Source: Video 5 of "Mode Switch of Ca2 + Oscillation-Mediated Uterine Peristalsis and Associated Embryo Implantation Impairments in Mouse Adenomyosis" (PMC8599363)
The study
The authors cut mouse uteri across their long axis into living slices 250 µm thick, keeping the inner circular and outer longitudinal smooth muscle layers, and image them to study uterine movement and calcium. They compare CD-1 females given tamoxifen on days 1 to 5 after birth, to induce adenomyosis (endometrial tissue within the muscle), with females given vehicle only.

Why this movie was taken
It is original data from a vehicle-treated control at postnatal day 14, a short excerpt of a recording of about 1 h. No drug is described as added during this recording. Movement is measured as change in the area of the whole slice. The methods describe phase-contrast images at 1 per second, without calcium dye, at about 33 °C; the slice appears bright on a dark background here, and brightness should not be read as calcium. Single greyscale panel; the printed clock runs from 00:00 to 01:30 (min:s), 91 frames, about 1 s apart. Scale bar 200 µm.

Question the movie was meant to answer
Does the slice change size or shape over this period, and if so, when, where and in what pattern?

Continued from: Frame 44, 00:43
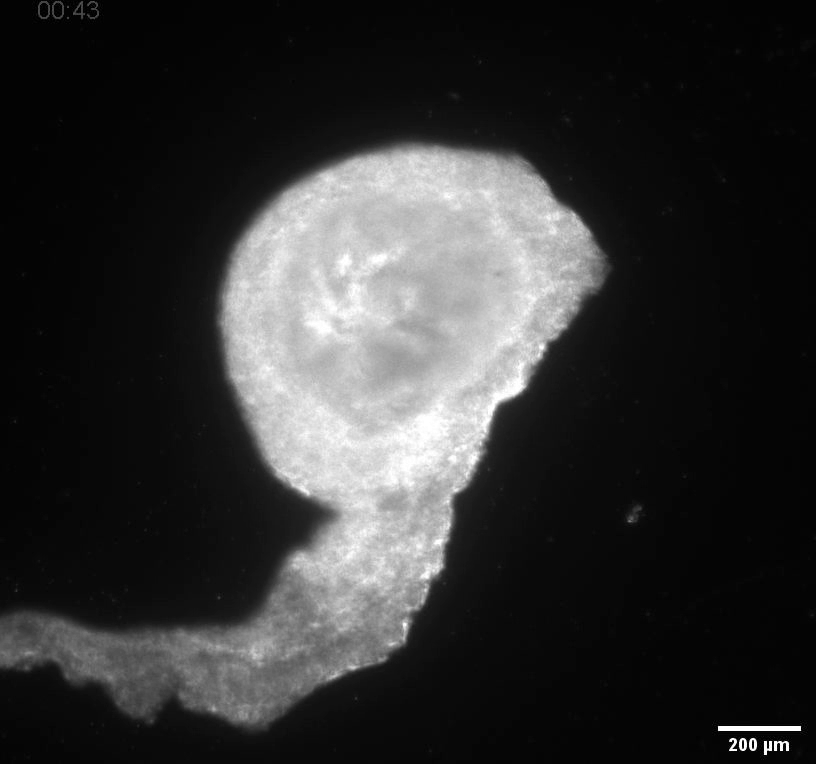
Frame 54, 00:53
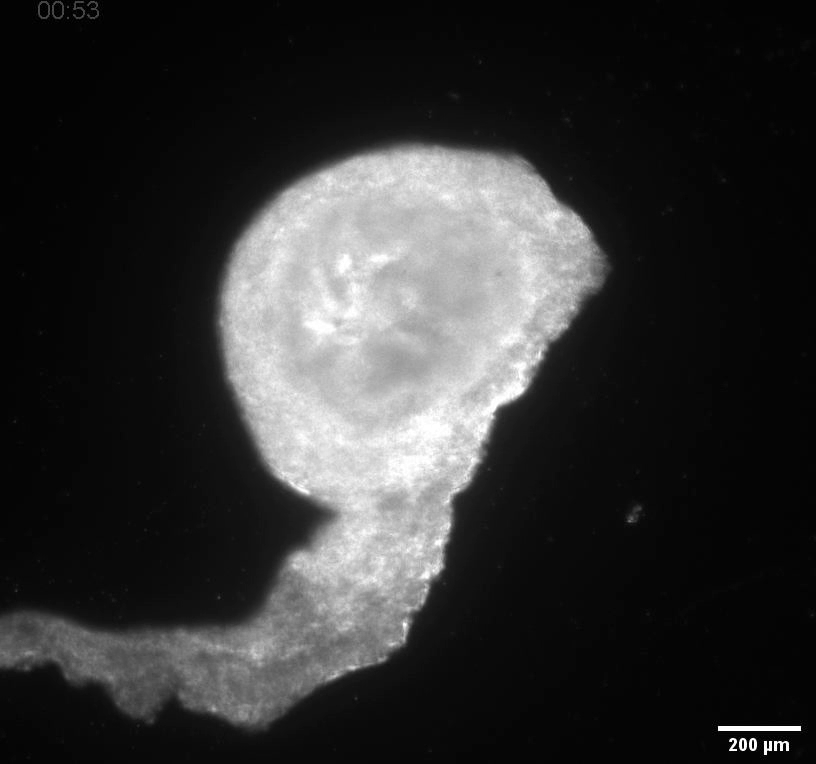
The ring finishes relaxing, rests, and at most shows a faint start of a fourth contraction at the end of this interval. The notched edge eases out by its last 6 µm and ring area creeps back to its resting value by about 00:48 to 00:50; after that the stromal border, folds and rim are nearly still. At 00:53 only the rim opposite the mesometrium moves, drawing in by about 3 to 4 µm, while the notched edge, the shoulder and the stroma's mesometrial border keep their resting positions.

A shift this small could be a chance movement, but the third contraction was preceded by a similar one on the same rim, so it is probably the first local shortening. If it develops, the interval will be about 18 to 19 s, slightly longer than before. The approach to rest takes most of the gap between contractions, so only a few seconds are truly motionless, and the muscle probably reaches threshold soon after its last force has gone.

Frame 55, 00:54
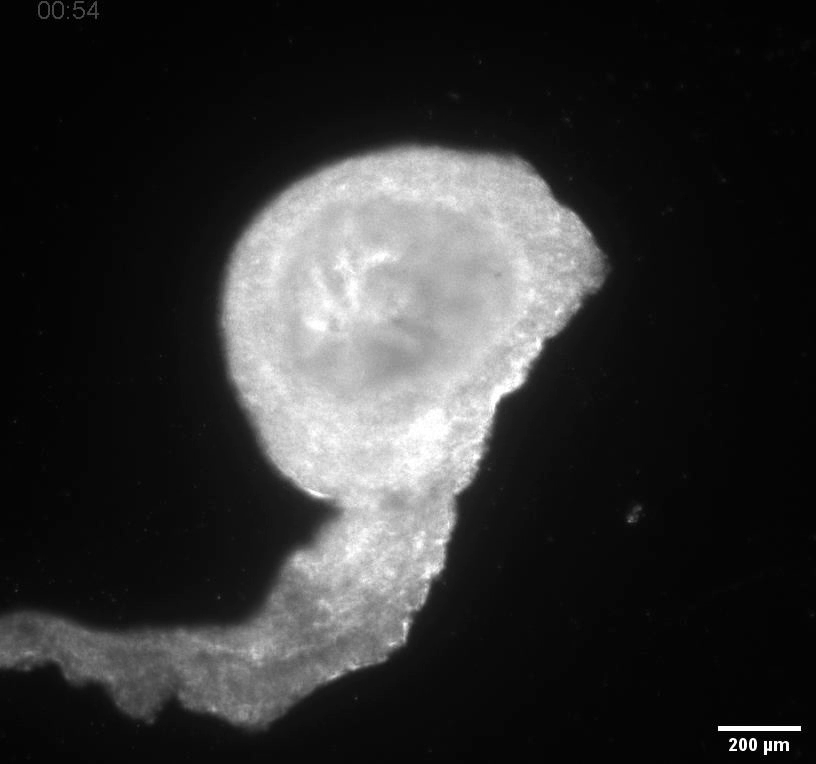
The fourth contraction is now under way. Within this second the notched edge pulls in by about 17 µm and the shoulder beside the strap by about 13 µm, while the rim away from the notch follows by only about 4 µm. The stroma's mesometrial border moves roughly 20 to 45 µm toward the lumen, further at its tip, as the wall there thickens, and the luminal folds shift by about 10 µm away from the notched edge. Ring area has fallen by 2%; the neck is tugged slightly, but the far strap stays still.

The far flank is again the late part of the ring, and the notched and opposite walls the early part. That order now recurs, which favours a preferred route for excitation, or a fixed mechanical difference around the ring, over chance. The contractions lie about 16, 17.5 and 19 s apart. This looks like slight slowing and exceeds the timing error, but three intervals cannot establish a trend. The third squeeze looked less complete in its first clear frame than this one does, probably because the exposure caught an earlier stage of spread.

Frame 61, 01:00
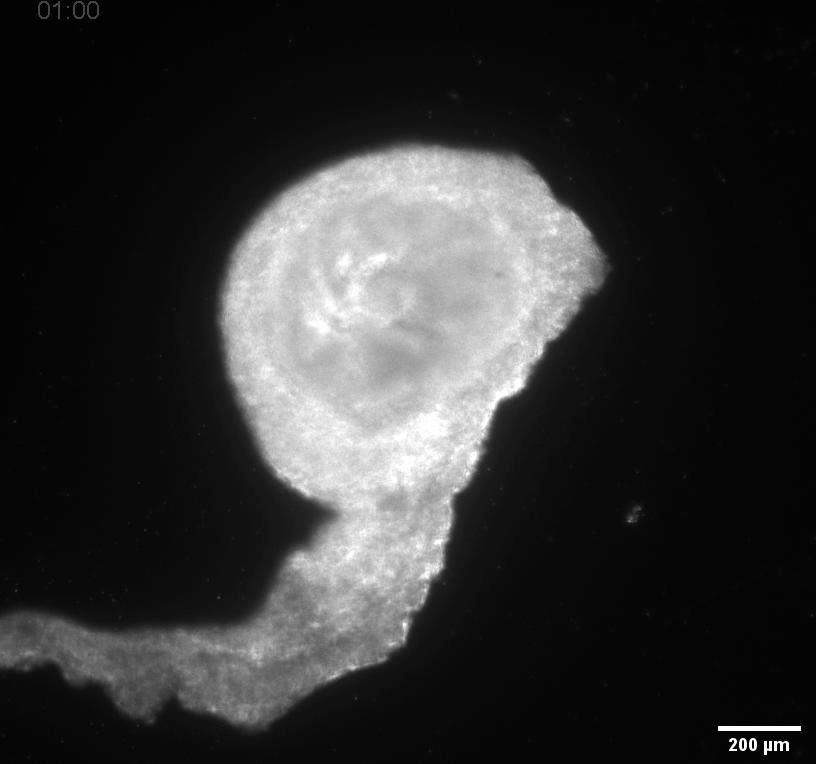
The muscle completes its fourth squeeze at 00:55 and then releases it, so this contraction was also brief and phasic. From 00:56 the ring opens, slows to a near-pause at 00:57 to 00:58, and then relaxes quickly from 00:59. By 01:00 the stroma's mesometrial border has moved back by roughly 35 to 55 µm from its tightest point and regained its pointed shape as the wall there thins. The shoulder beside the strap has eased out by about 15 µm and the notched edge by about 12 µm of the 22 it lost. The luminal folds stay soft at first, then separate and sharpen as the lining settles, and the far strap stays still.

The near-pause again falls about four seconds after onset, where earlier cycles tightened again or paused, so a late spike in the burst probably keeps force up briefly before it decays. The shoulder is almost recovered while the notched edge still lags, as before, although shape cannot separate active relaxation from passive recoil. Another contraction would be due around 01:10 to 01:12.

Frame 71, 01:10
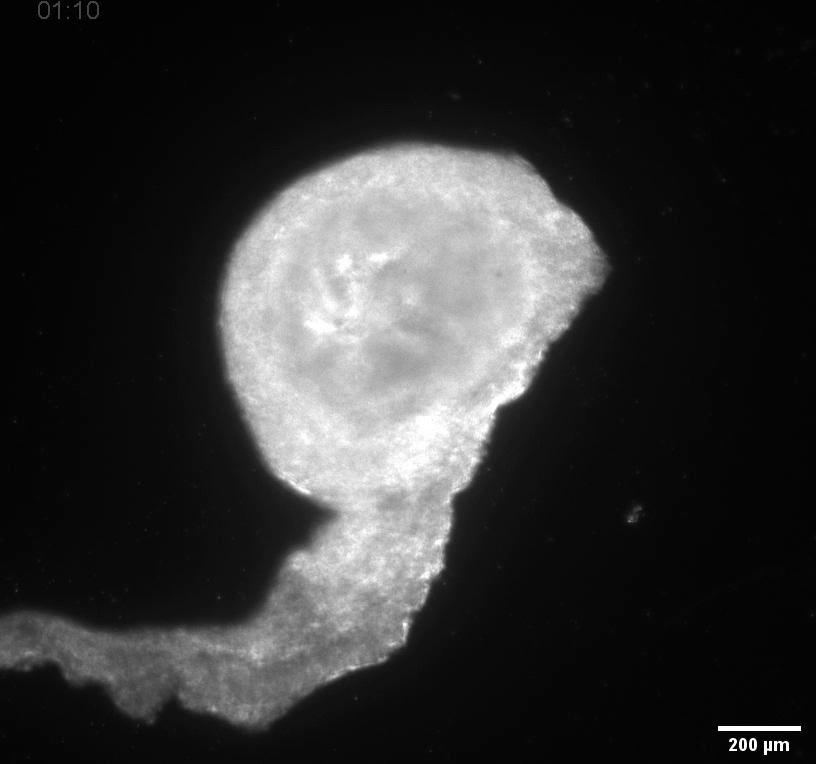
The muscle completes its fourth relaxation and then rests to the end of this interval. The notched edge eases outward by its last 10 µm or so, most of it by 01:04, while the wall there thins and the luminal folds sharpen. From about 01:06 the inner border, folds and rim are nearly still, and at 01:10 the notched edge, the shoulder and the stroma's mesometrial border are all at their resting positions, with no sign yet of another squeeze.

The notched side has thus settled last in all four cycles. The ring regains its full resting area, so neither the slight lengthening of the intervals nor the repeated contractions have left residual tone that this outline can show. The next contraction is due about now if the pacing cells keep to the earlier intervals of 16 to 19 s. Stillness up to this point suits a threshold process that builds electrically without any visible shortening.

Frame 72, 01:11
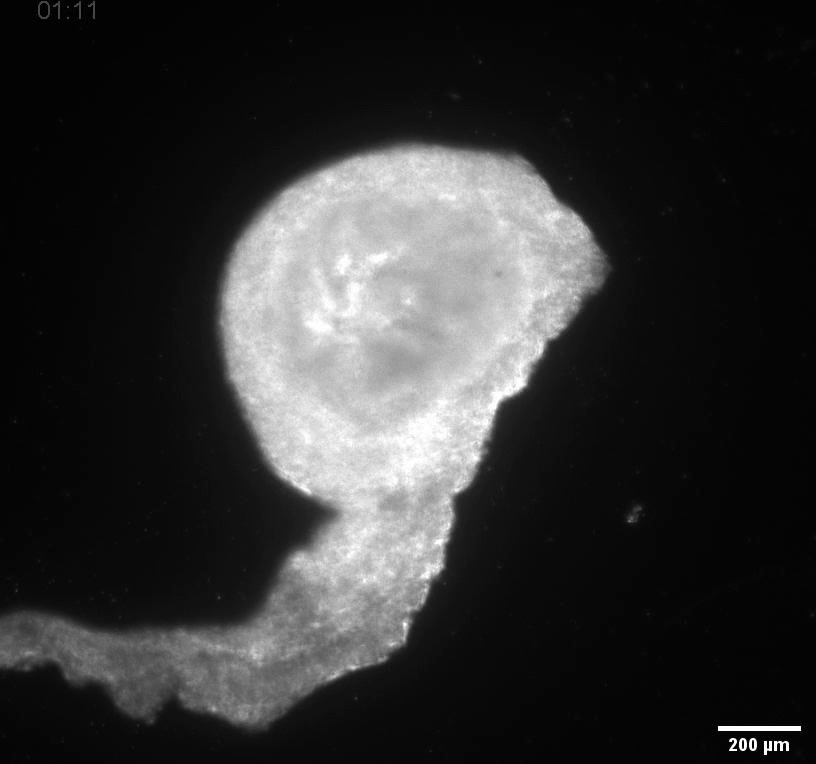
The fifth contraction begins, and once more it starts away from the mesometrium. The notched edge moves about 10 µm toward the lumen and the shoulder beside the strap about 5 µm, while the rim opposite the mesometrium shifts by about 3 µm and the rim away from the notch not at all. The stroma's mesometrial border retreats by 7 µm at most and keeps its point. The luminal folds stay in focus and move by about 5 µm away from the notched edge, as expected if that wall is the one pushing. Ring area is down by 0.6%.

The notched edge moved early in the first, second and third contractions too, so the order around the ring looks fixed. A preferred site where excitation enters the circular layer would explain it; so would a freer edge that yields before the rest. Pacing cells in uterus may not occupy a fixed site, at least in human muscle [PMC13134432], so a steady order here would be worth explaining. Contractions are now about 16 to 19 s apart, which supports an intrinsic rhythm that is only approximately regular.

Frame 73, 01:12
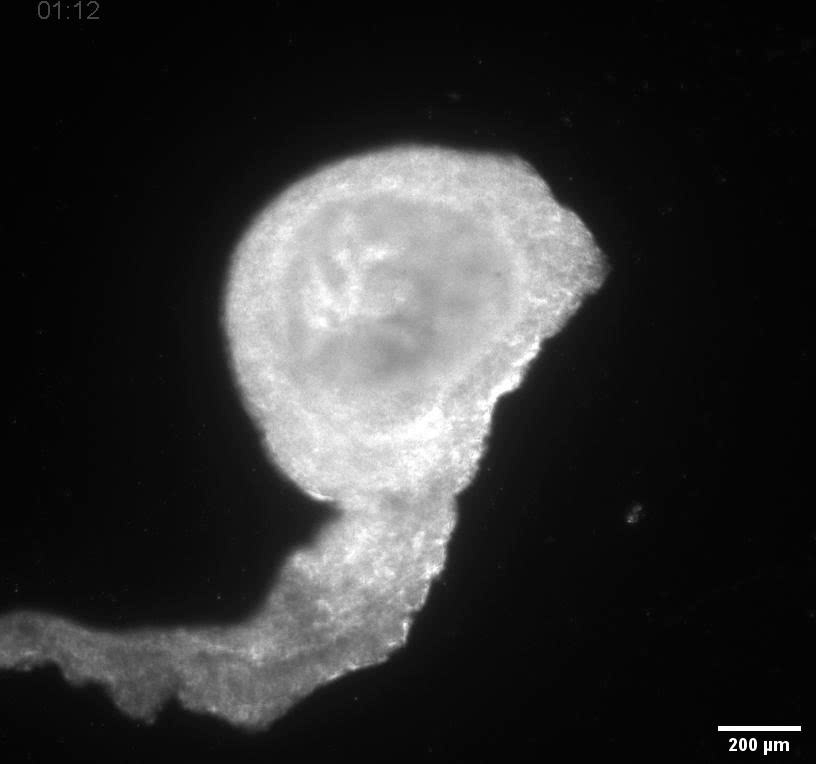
The fifth contraction deepens and now involves the whole ring, so the squeeze again takes about two seconds to become complete. The stroma's mesometrial border, nearly still a second earlier, rounds off and moves roughly 30 to 50 µm toward the lumen as the wall there thickens. The outer wall follows by about 12 µm more at the shoulder beside the strap, 8 µm away from the notch and 14 µm more at the notched edge, taking ring area 3% below rest. The luminal folds soften and shift by 10 to 15 µm away from the mesometrium as the lining is squeezed, and the far strap stays still.

The notched wall led and the mesometrial and far walls caught up, as in the third contraction. Excitation spreading round coupled circular fibres would produce this, and so would force rising at different rates in muscle excited almost together. The squeeze is as deep as the earlier ones, so its strength does not depend visibly on the slightly varying interval before it.

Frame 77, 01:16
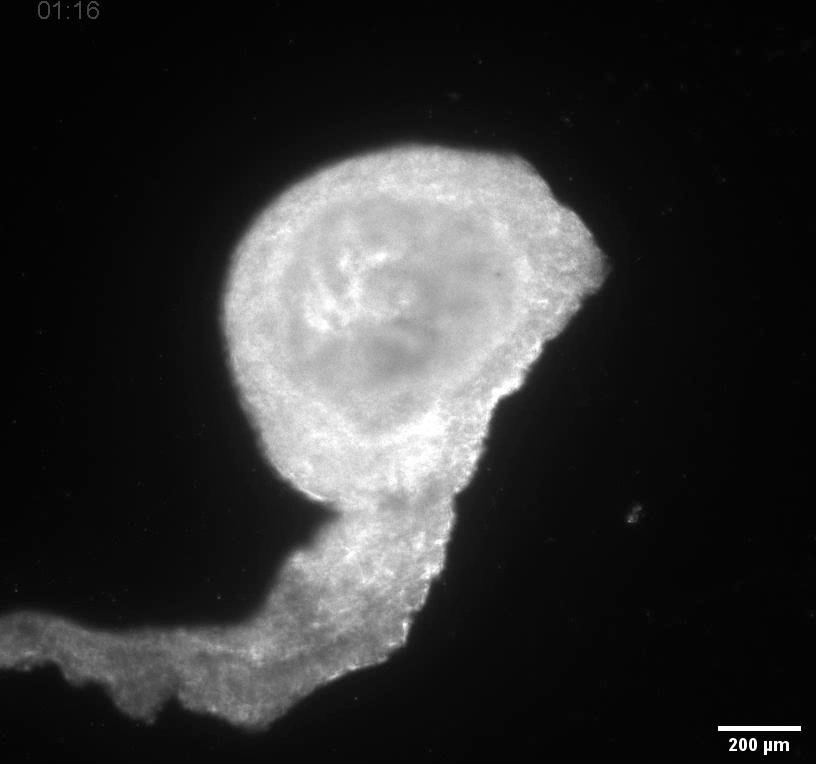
The muscle is releasing its fifth squeeze after peaking at about 01:12 to 01:13. The stroma spreads back toward the mesometrium, its border there advancing by roughly 20 to 50 µm and regaining its point as the wall beside the strap thins. The luminal folds drift back toward the mesometrium by roughly 10 µm, and the shoulder eases outward by about 8 µm. The notched edge has recovered about 7 µm of its 23.

The release is smooth so far, with no re-tightening or pause at three to four seconds after onset, unlike the earlier cycles. That could mean that the burst contained fewer action potentials this time, or that a later one is delayed. Otherwise the time course fits force decaying as calcium is cleared and myosin dephosphorylated, probably with the squeezed lining recoiling against the ring. If the sequence holds, the notch side should settle last, and the next contraction would be due around 01:27 to 01:30.

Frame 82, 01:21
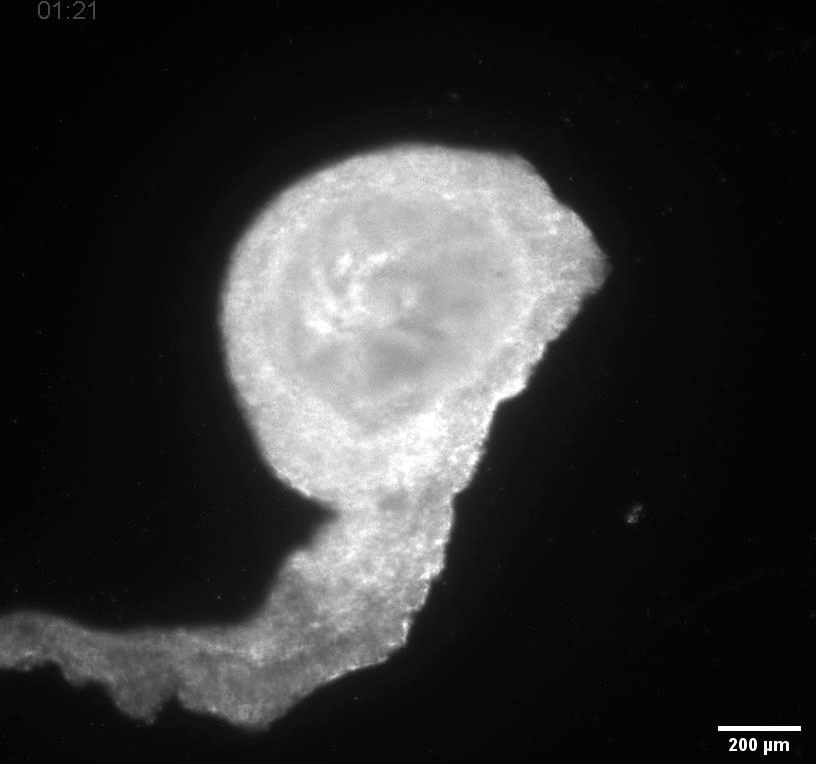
The muscle interrupts its fifth relaxation with a clear second squeeze at 01:18, about seven seconds after the contraction began. Until 01:17 the ring is opening and has regained about 40% of its lost area. Within the next second it narrows again: the shoulder beside the strap draws in by about 8 µm, the rim away from the notch by about 6 µm, and the stroma's mesometrial border by roughly 10 to 30 µm, so that the border blunts and the wall there thickens. The notched edge pulls in by only about 4 µm and the rim opposite the mesometrium moves slightly outward, so this squeeze is strongest on the mesometrial side and the flank away from the notch. The ring then relaxes and by 01:21 has recovered about two thirds, with the notched edge still lagging.

Earlier cycles showed a smaller re-tightening or pause at three to four seconds. Here the second event comes later, when more force has been lost, so it stands out as a separate, partly fused twitch. A delayed action potential reaching mainly the mesometrial part of the ring would explain both its timing and its place. The far strap stays still, so stage movement is unlikely.

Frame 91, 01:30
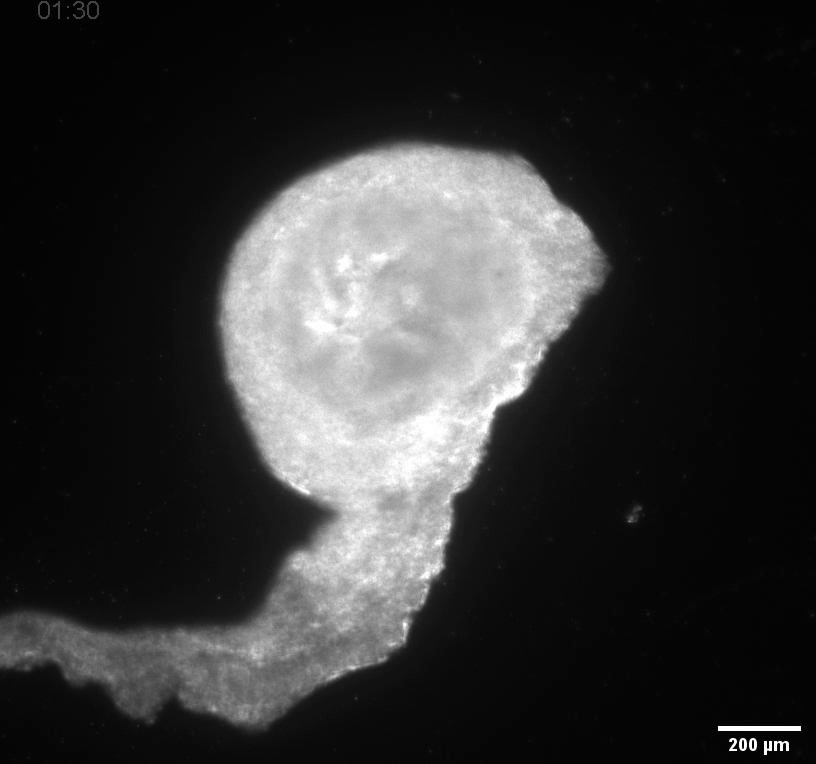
The ring completes its last relaxation and rests to the end of the excerpt, with no sixth contraction. The notched edge eases outward by its last 8 µm, mostly by about 01:26, and ring area creeps back to its resting value by about 01:28. From then to 01:30 the rim, folds and mesometrial border are nearly still at their resting positions, with no early pull at the notched edge or the opposite rim such as preceded the earlier squeezes.

Counting from the main squeeze at 01:11, about 18 to 19 s have passed, as long as the longest earlier interval, so a missed beat cannot be claimed. The extra squeeze at 01:18 may also have reset the wait, because the muscle has had only 12 s since then to recover from its last activity. The excerpt ends too soon to tell. Overall, this P14 control slice contracts spontaneously five times, fast in and slower out, shrinking its ring by about 3% each time, with further twitches or pauses on the falling phase.

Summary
This slice of two-week-old control uterus behaves as a self-exciting muscle ring around a soft lining. Main contractions first become visible at about 00:01, 00:17, 00:35, 00:53 and 01:11, and their mid-points lie 16 to 19 s apart. In each, the ring shrinks within one to two seconds. The notched edge, the rim opposite the mesometrium or both move first, and the mesometrial wall and the flank away from the notch join up to a second later. The ring regains half its lost area in about 6 to 7 s and nine tenths in 11 to 12 s, mesometrial side first and notched side last. The return carries a small second tightening in the first two cycles, a pause in the third and fourth, and a clear second squeeze at 01:18 in the fifth, which delays recovery by about 2 s. No sixth contraction has begun by 01:30.

In uterine muscle generally, action potentials admit calcium through L-type channels, myosin light-chain kinase activates myosin, and gap junctions recruit neighbouring cells; calcium removal and myosin phosphatase then allow relaxation. Here that probably happens mainly in circular fibres, with the compressed lining helping the recoil. The movie shows movement only, so pacemaker cells, calcium and longitudinal force remain inferred.

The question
Yes, the slice changes both size and shape, in five repeated phasic contractions. The area of the ring falls by about 3% each time, or about 2.3% for the whole visible slice with its passive strap, and returns to the same resting value. The outer rim moves most at the notched edge, by about 22 µm, then at the shoulder beside the strap, by about 18 µm, and by about 9 µm away from the notch. The inner border moves most on the mesometrial side, by roughly 30 to 60 µm. Compare rest at 00:00 with contraction at 00:18, recovery at 00:40, the second squeeze at 01:18 and rest at 01:30.

Timing, place and size are answered clearly for this excerpt. The lengthening of the intervals from 16 to 19 s, then 17.6 s, is too short a series for a trend, and 90 s cannot establish long-term regularity.

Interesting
First, the contractions are not single twitches. The later tightening or pause on the falling phase, and the separate squeeze at 01:18, would fit bursts of a few action potentials whose forces partly fuse; in models of rat uterine cells, calcium adds up during repeated spikes [PMC6002389]. In another slice filmed for the same study, repeated dips in area ride on a longer contraction, so the behaviour is not unique to this one. I am confident of the mechanical events, less of their electrical cause. Recording voltage or fast calcium together with area would test it.

Second, shortening starts on the notched or opposite side and reaches the mesometrial side later, while recovery runs the other way. This could reflect a preferred route of excitation or a freer edge that yields first. The order repeats, its cause is uncertain; fast calcium imaging in several slices, with gap junctions blocked, could separate spread of excitation from mechanics.

Third, the far strap stays still although mesometrium generally contains smooth muscle. Its muscle may be sparse, immature or poorly coupled to the ring, or may pull out of plane. Confidence is low; actin and connexin-43 staining, plus local stimulation of the strap, would help.

